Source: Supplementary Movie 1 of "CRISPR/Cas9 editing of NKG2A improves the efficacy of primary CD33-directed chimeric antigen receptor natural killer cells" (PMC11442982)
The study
The authors engineer primary human natural killer (NK) cells with a CD33-targeting chimeric antigen receptor (CAR33), a CRISPR/Cas9 knockout of KLRC1 (the gene for the inhibitory receptor NKG2A), or both, and test them against acute myeloid leukemia (AML) cells in culture and in mice.

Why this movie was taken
It is the control of a live-imaging killing assay, with OCI-AML2 cells (a human AML line) incubated without NK cells; companion movies add different NK cells. Viable tumor cells are green (GFP); apoptotic cells are red (Annexin V dye in the medium). Colors are overlaid on a grey transmitted-light image. Single panel, IncuCyte S3, 10x, fibronectin-coated 96-well plate. The printed clock runs from 0d 0h 0m to 1d 2h 30m (26.5 h). Methods give one image every 30 min, but the file has 41 frames, so the frame spacing is uncertain. Scale bar 400 µm; field 1.75 x 1.29 mm. Small dark specks between the cells are not identified.

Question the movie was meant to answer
How do the number, arrangement and green or red labeling of leukemia cells behave over about a day without NK cells?

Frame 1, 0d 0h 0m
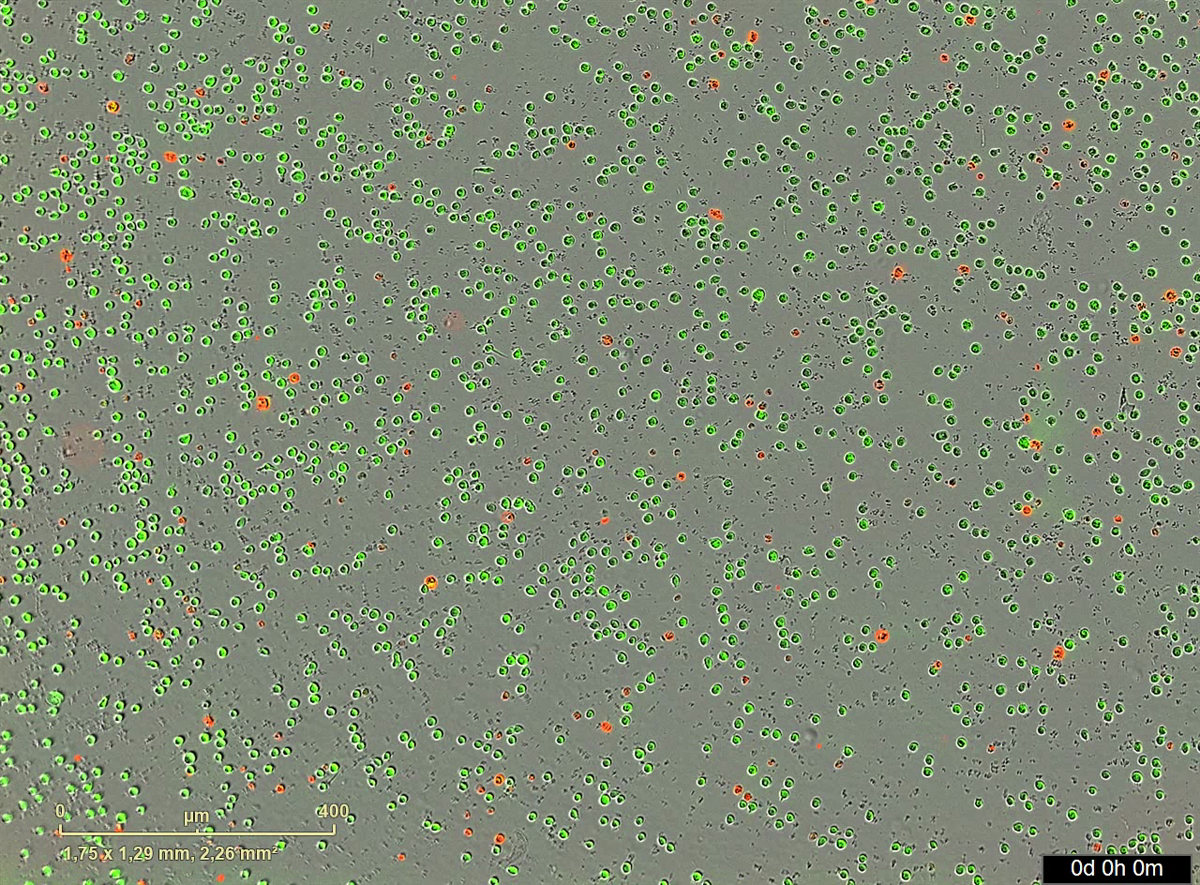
OCI-AML2 cells, a human myeloid leukemia line, are here alone in the well, so this movie measures how they survive and multiply when nothing is attacking them. These blasts normally grow in suspension and divide without needing firm attachment; the fibronectin coat probably holds them loosely through integrins as they settle. Living cells retain GFP in their cytoplasm. A dying cell loses its membrane lipid asymmetry and exposes phosphatidylserine, which Annexin V binds; a cell that has ruptured also binds it, so the dye alone does not separate apoptosis from other death. In the companion wells, NK cells can kill by releasing perforin and granzymes, with CAR33 directing them to CD33 and KLRC1 loss removing the NKG2A brake that HLA-E engages. This well sets the background against which that killing is judged.

At time zero the population is largely viable: most cells are round, GFP-positive and single or in pairs and short chains, spread unevenly without large clusters. A scattered minority already carries Annexin V, some as small shrunken bodies and others as larger, irregular cells. With no NK cells present, these deaths probably come from culture turnover or handling before imaging. The specks between cells could be fragments or medium debris, and cannot be counted as leukemia cells.

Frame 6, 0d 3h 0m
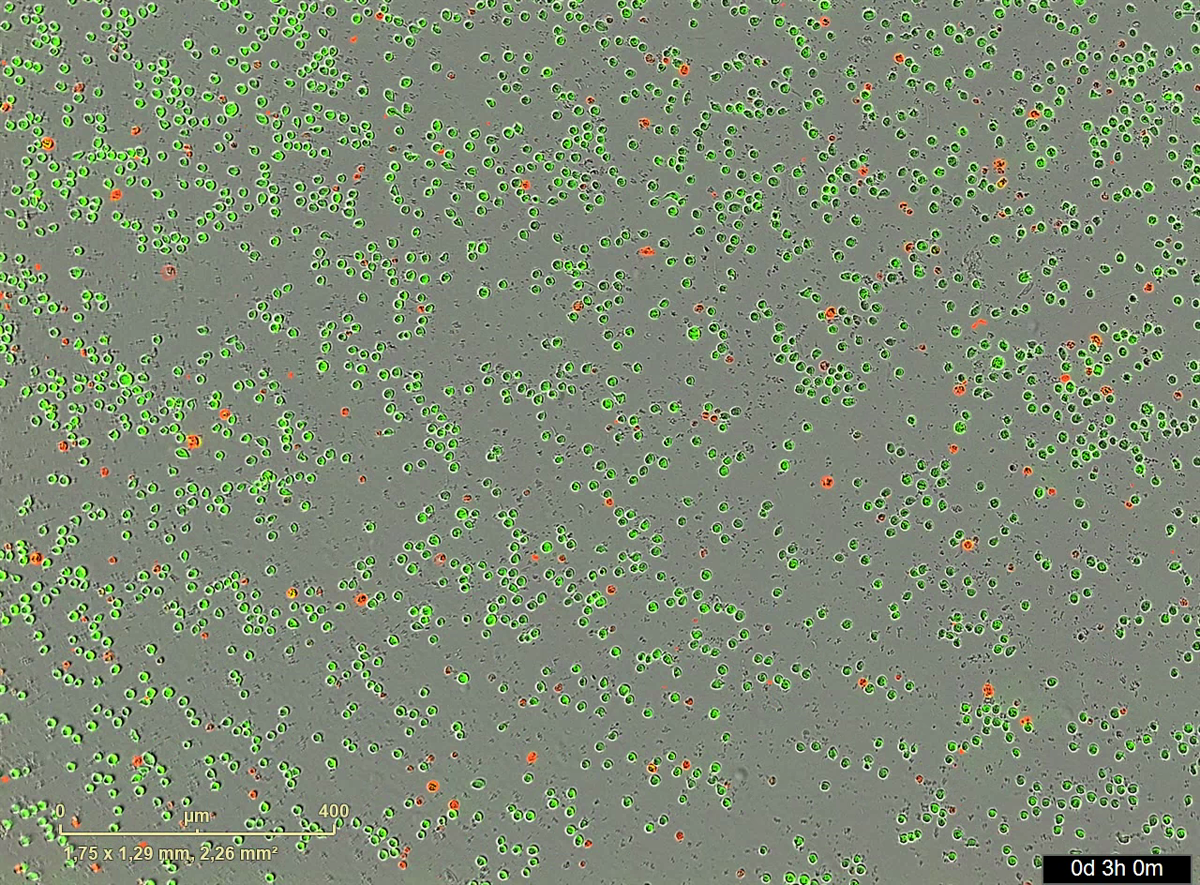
The viable blasts are starting to move and gather, so the even scatter is giving way to loose groups and files of GFP-positive cells, separated by emptier patches. The field as a whole shifts, mostly by the first half-hour image, when some dead cells also move together, as if still settling. After that most Annexin V-positive cells keep their spacing while living cells move by about half a cell diameter or more each half-hour, each in its own direction. That argues against simple drift or flow and for active crawling, probably actin-driven and gaining traction on fibronectin through integrins. Cell-cell adhesion could then hold cells that meet, though repeated encounters alone might give the same pattern. The groups are still open, with individual cells distinguishable.

The population is already growing. In the area visible throughout, viable cells rise by about 13% by 3h, and one large round cell at 2h30 is replaced by two smaller touching cells at 3h, as expected of division. Annexin V-positive cells also rise there, from about 100 to 136, most by 1h30; delayed dye binding, settling or handling damage could explain this. They remain a scattered minority of under 10%, with no wave of spontaneous death.

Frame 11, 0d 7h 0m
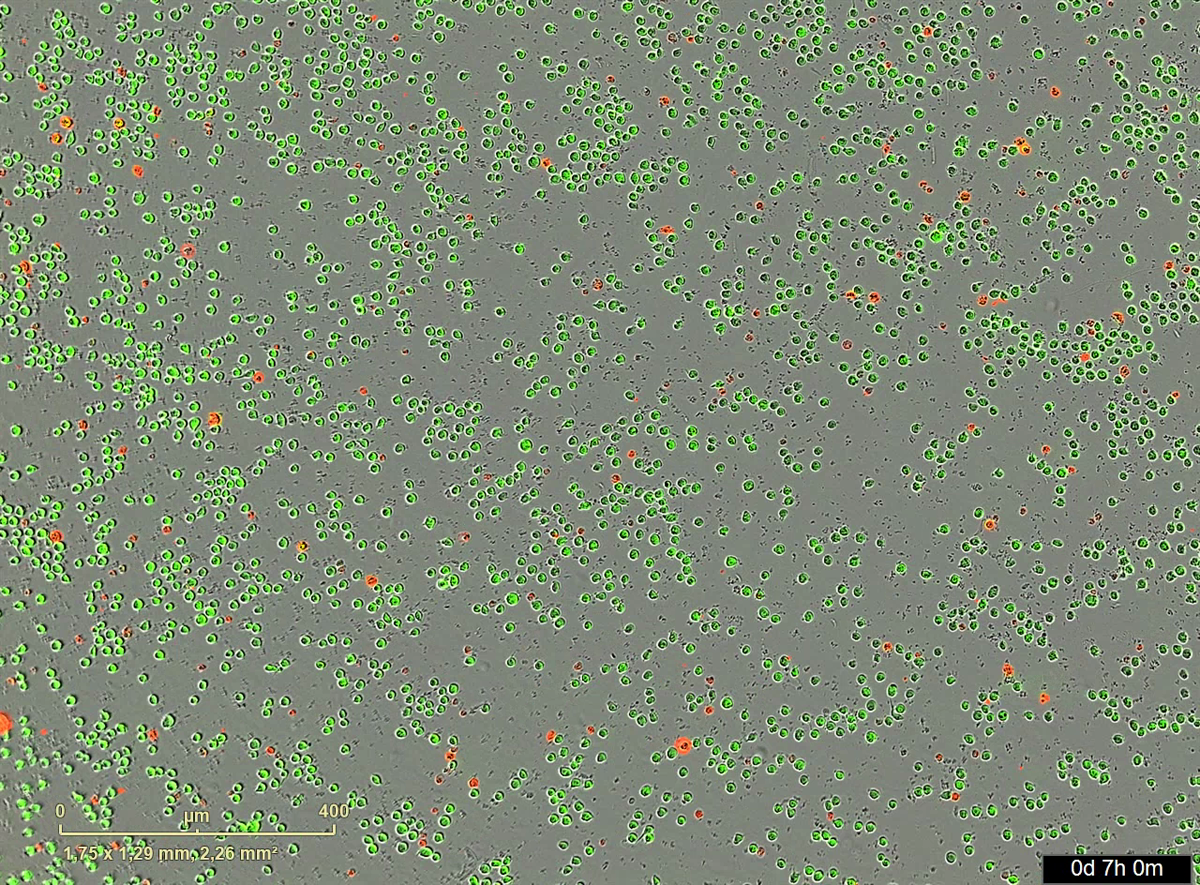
The blasts keep crawling and trading neighbours, so grouping at this stage is reversible. A patch of living cells packs tightly beside a large Annexin V-positive cell by 4h 30m and has spread into looser strands by 6h 30m, while small compact groups appear elsewhere. Several dead cells in that area again hold their spacing throughout, which supports active motility. The loosening weakens the idea of firm cell-cell adhesion: contacts are probably weak or brief, with integrin-based traction on fibronectin able to pull cells apart again.

Death continues at a low background rate. Between 4h 30m and 6h 30m, two cells in a populated patch become Annexin V-positive while apparently retaining some GFP, as expected if phosphatidylserine is exposed before the cytoplasm leaks out, although overlap with a living neighbour could look the same. These losses are isolated. Viable cells in the area visible throughout are about 16% more numerous than at 3h, while the Annexin V-positive number stays flat. Because every part of the field has gained cells since the start, division explains the filling of empty areas better than migration between them.

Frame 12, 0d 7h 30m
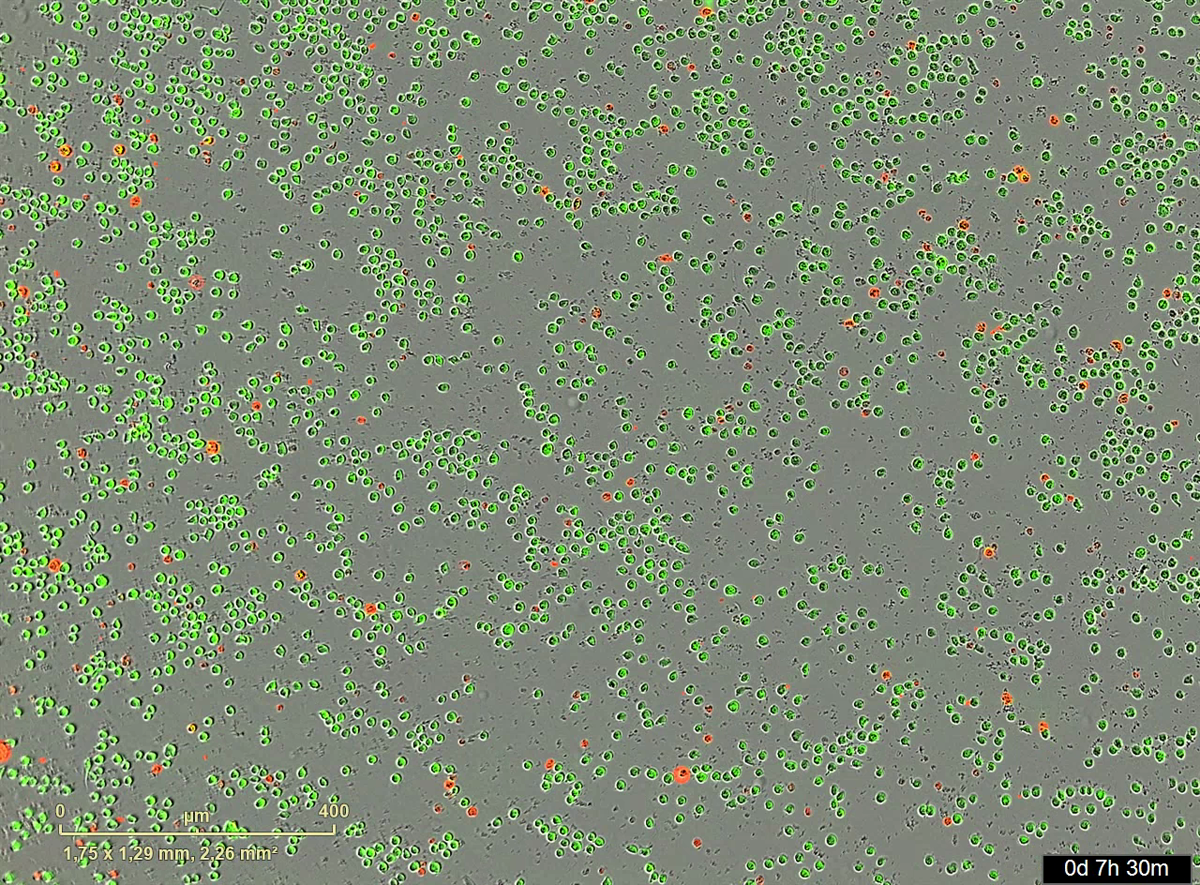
The viable blasts keep remodelling their neighbourhoods within half an hour, too fast for growth to explain and best explained by crawling. The whole view shifts, but the larger Annexin V-positive cells shift together and keep their spacing, so they serve as landmarks. Against them, living cells around a large dead cell redistribute into a curved file, and those around a paler one change places. Some GFP-positive cells are teardrop-shaped or angular, consistent with actin-driven polarisation and traction on fibronectin, although contact with neighbours could also deform them.

Not every contact is fleeting: one compact group of about a dozen or more cells stays together and looks slightly fuller. Passing cells probably linger in such groups, through weak adhesion or crowding, while others leave looser strands.

Most Annexin V-positive cells here can be matched to the previous image, with no clear burst of new death. Half an hour is too short to attribute local crowding to division.

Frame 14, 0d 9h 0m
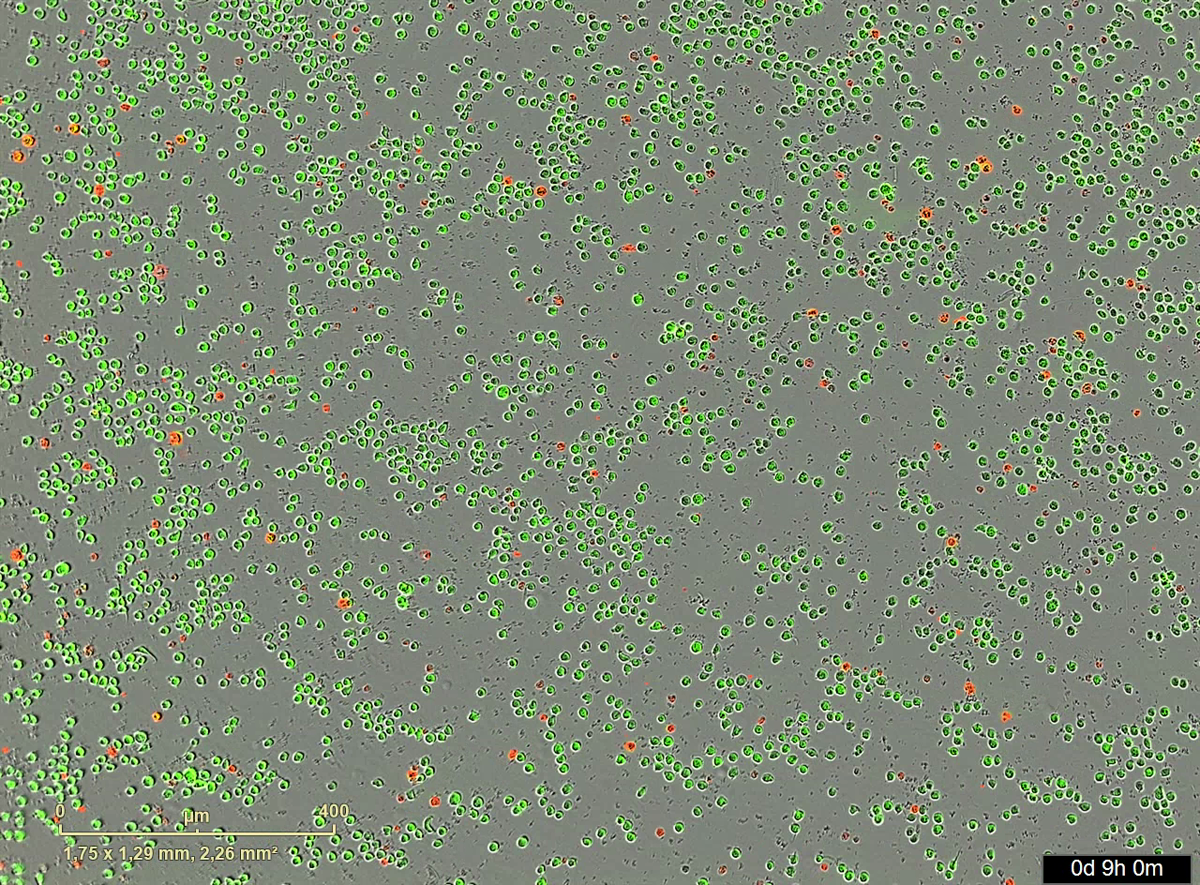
The blasts keep crawling into and out of groups, so the crowding reflects a balance between arrival and departure. Measured against the large Annexin V-positive cell beside it, the compact group I said was staying together has opened by 8h and looks smaller by 9h, so its cohesion was only temporary. Meanwhile living cells pack closely against the pale dead cell nearby, and a broader patch fills in elsewhere. One GFP-positive cell now trails a thin process, probably a retraction fibre or stretched tail left as it pulls away from fibronectin.

Most Annexin V-positive cells keep their spacing, and no burst of death appears. One exceptionally large Annexin V-positive body, which held a small dark core at 7h 30m, is reduced to that labelled core by 8h. The swollen membrane around a shrunken cell has probably collapsed or torn away, and the remnant, now less firmly held, lies about three cell diameters off by 9h. Loss of label here therefore need not mean recovery. Division is adding cells: viable numbers in the area visible throughout rise about 5% since 7h 30m, and one isolated large round cell is replaced at 8h by two smaller touching cells, with a third beside them.

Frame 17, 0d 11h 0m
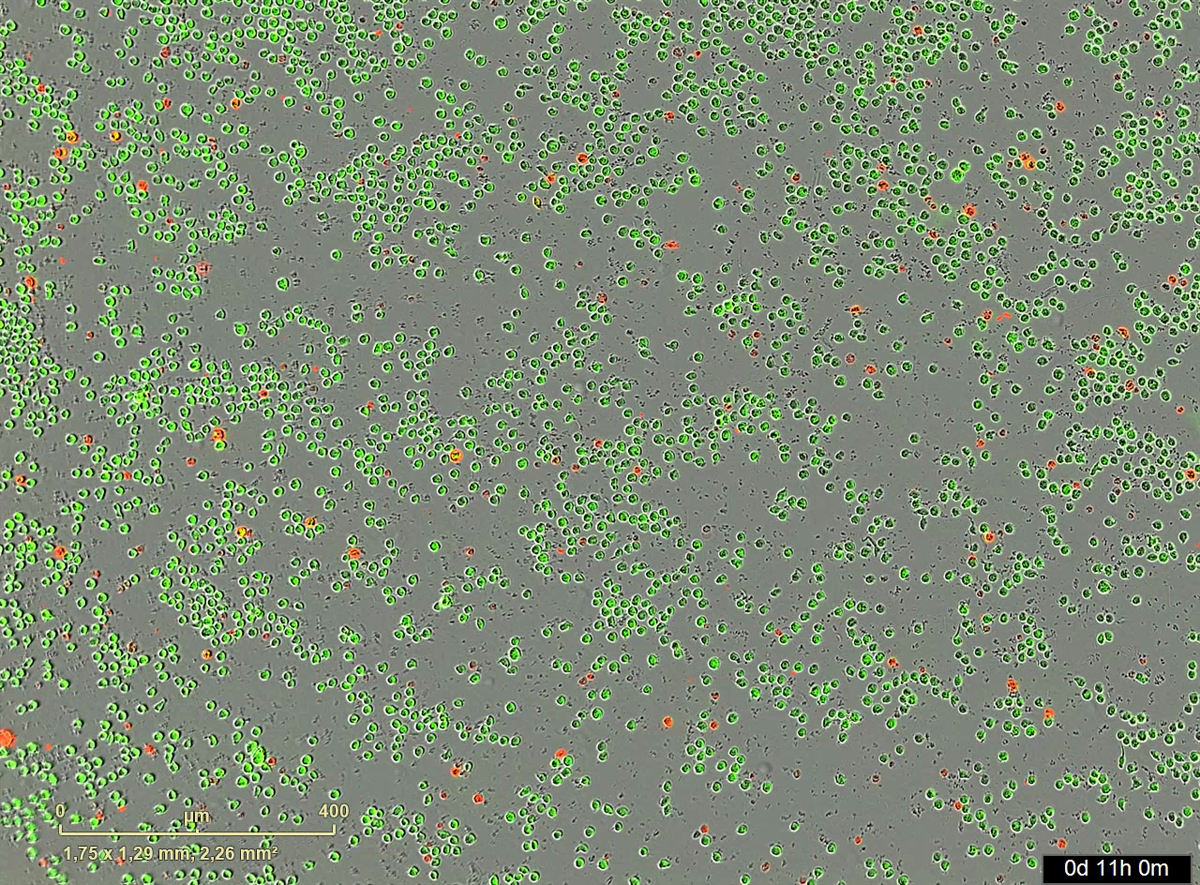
Some blasts are now staying together and probably piling up, so grouping is no longer only a matter of brief encounters. Measured against a large Annexin V-positive cell nearby, one knot of GFP-positive cells holds its place from 9h30 to 11h and brightens, while a loose, elongated group elsewhere draws into a compact clump. Overlapping cytoplasm would brighten GFP locally without more expression per cell. Cell-cell adhesion may be winning over traction in these spots, which tempers my view that contacts are only weak or brief, although cells around them still trade places and widen the gap beside the pale dead cell. The thin process seen at 9h is gone by 10h, as expected of a retraction fibre or tail.

Not every corpse is a fixed landmark. One large Annexin V-positive cell leaves its living neighbours and travels about 100 µm, some seven cell diameters, between 9h and 10h, while dead cells near it hold their places; it is probably loosely attached and carried by fluid or a crawling cell.

Death remains sporadic. One cell gains Annexin V by 10h and is plainly double-labelled by 11h, and another appears at 11h; both seem to retain GFP, consistent with early phosphatidylserine exposure. The dense margin partly reflects the field shift, but viable cells also rise about 9% since 9h in the area visible throughout, as division would produce.

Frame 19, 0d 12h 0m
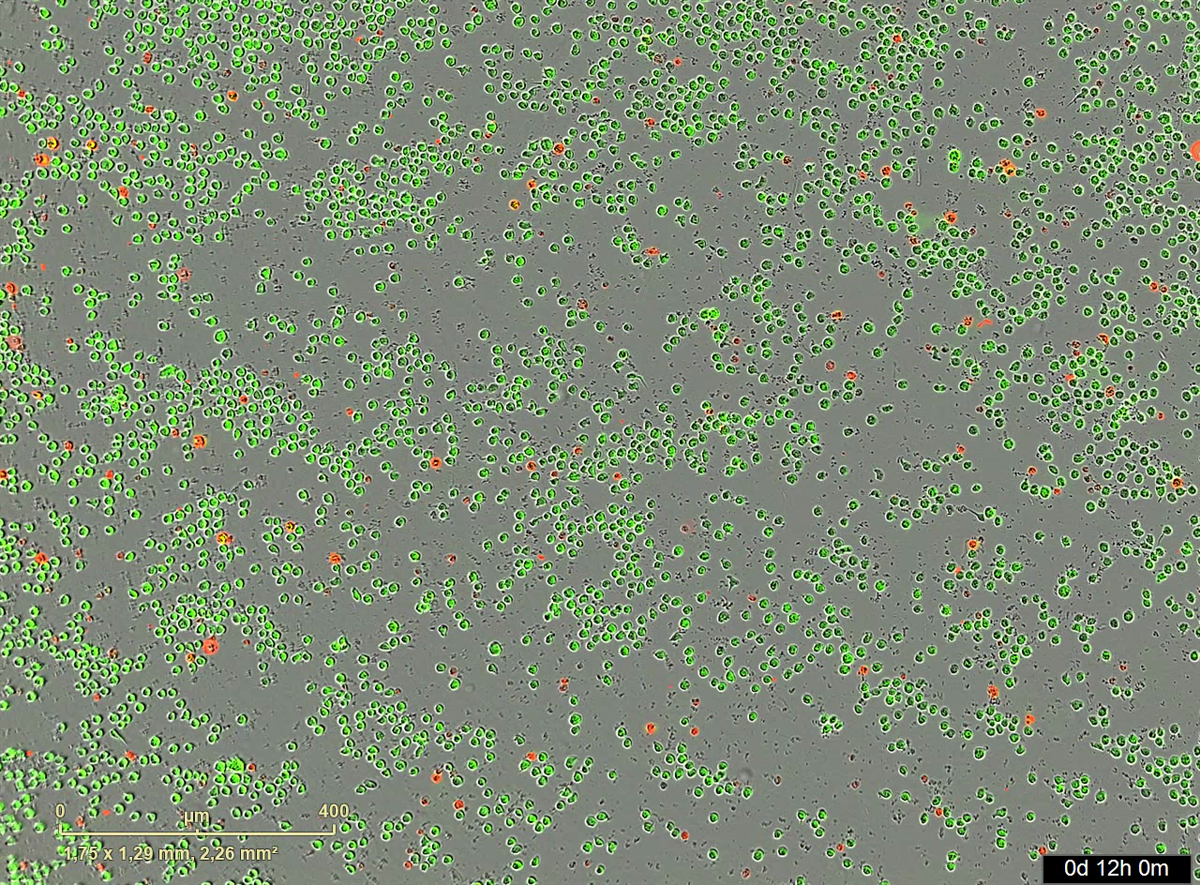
Dying blasts are passing through distinct stages while the living population keeps regrouping. One cell that carried both GFP and Annexin V at 11h keeps Annexin V but has lost most of its GFP by 12h. This suggests that phosphatidylserine exposure was followed by membrane leakage and loss of cytoplasm. Another double-labelled cell beside a crowded patch retains its GFP, so the pace differs between cells.

At the edge of a nearby group, an unusually large Annexin V-positive body appears pale by 11h30 and bright by 12h, without obvious GFP. A swollen, leaky cell would let the dye reach its inner membrane leaflet; a dead cell settling there could look similar. A second pale, swollen body also appears. These are still isolated losses.

Living cells gather more tightly around a small dead cell nearby, while two bright knots of GFP-positive cells persist, supporting locally sustained adhesion. Crawling sets the local crowding, but over the area visible throughout viable cells are now about 60% more numerous than at the start, so growth outruns these losses.

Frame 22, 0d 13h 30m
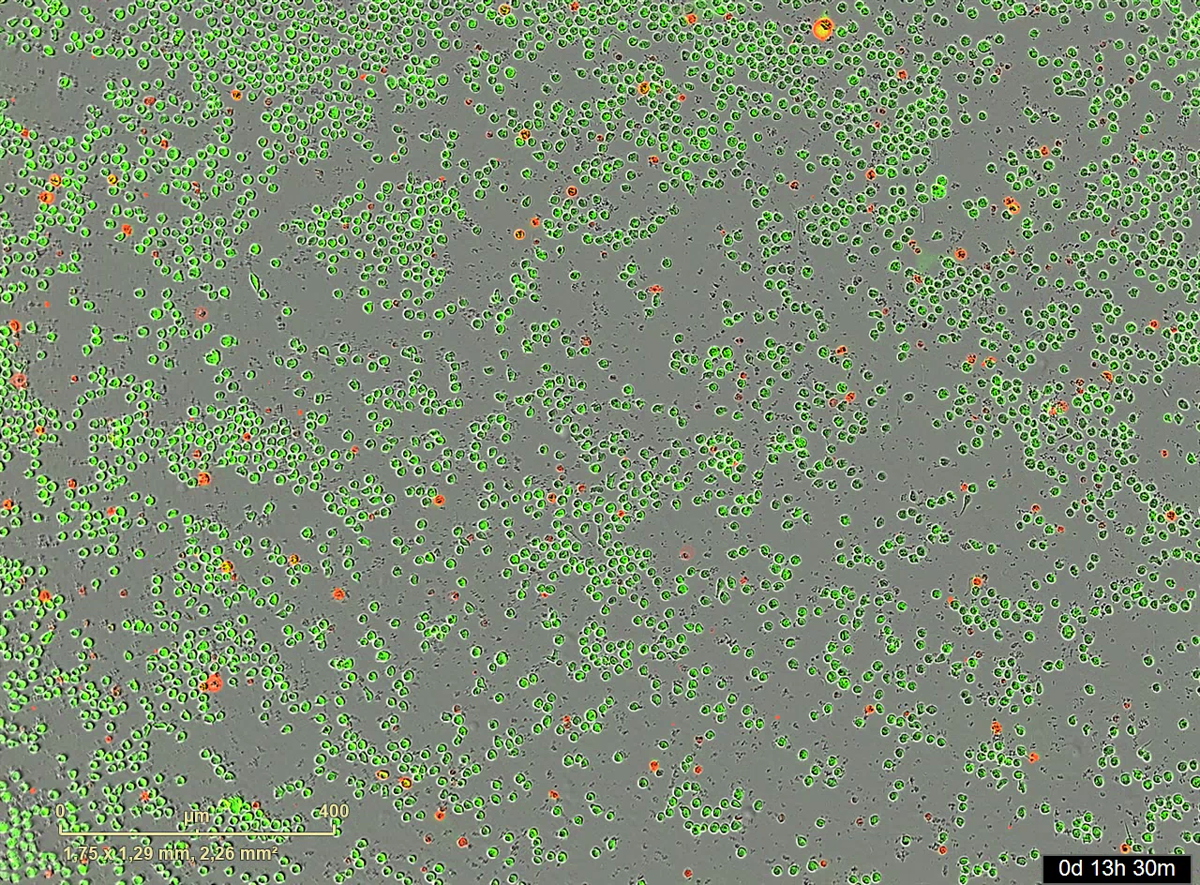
The blasts are still crawling, and some now polarise strongly on fibronectin. An angular living cell in open space appears to stretch into a spindle between 13h and 13h30, and a cell elsewhere trails a thin process. Integrin-supported, actin-driven spreading is the likely cause; it does not by itself indicate differentiation. Contacts vary in stability: the patch around a small dead cell stays crowded, two bright knots persist, and another compact group loosens outward.

Most corpses hold still, including the larger ones, but two smaller Annexin V-positive cells beside living groups shift by about three to four cell diameters from 12h to 13h30. Living neighbours may be pushing or dragging them.

Death stays sporadic. By 13h30 two neighbouring cells carry both Annexin V and GFP, consistent with early phosphatidylserine exposure. The large double-labelled body newly in full view was already at the field's edge at 12h30, so it is not a new death. Growth continues: viable cells rise about 7% since 12h in the area visible throughout, and an isolated large round cell at 12h is replaced at 12h30 by two smaller touching cells, a clear candidate division.

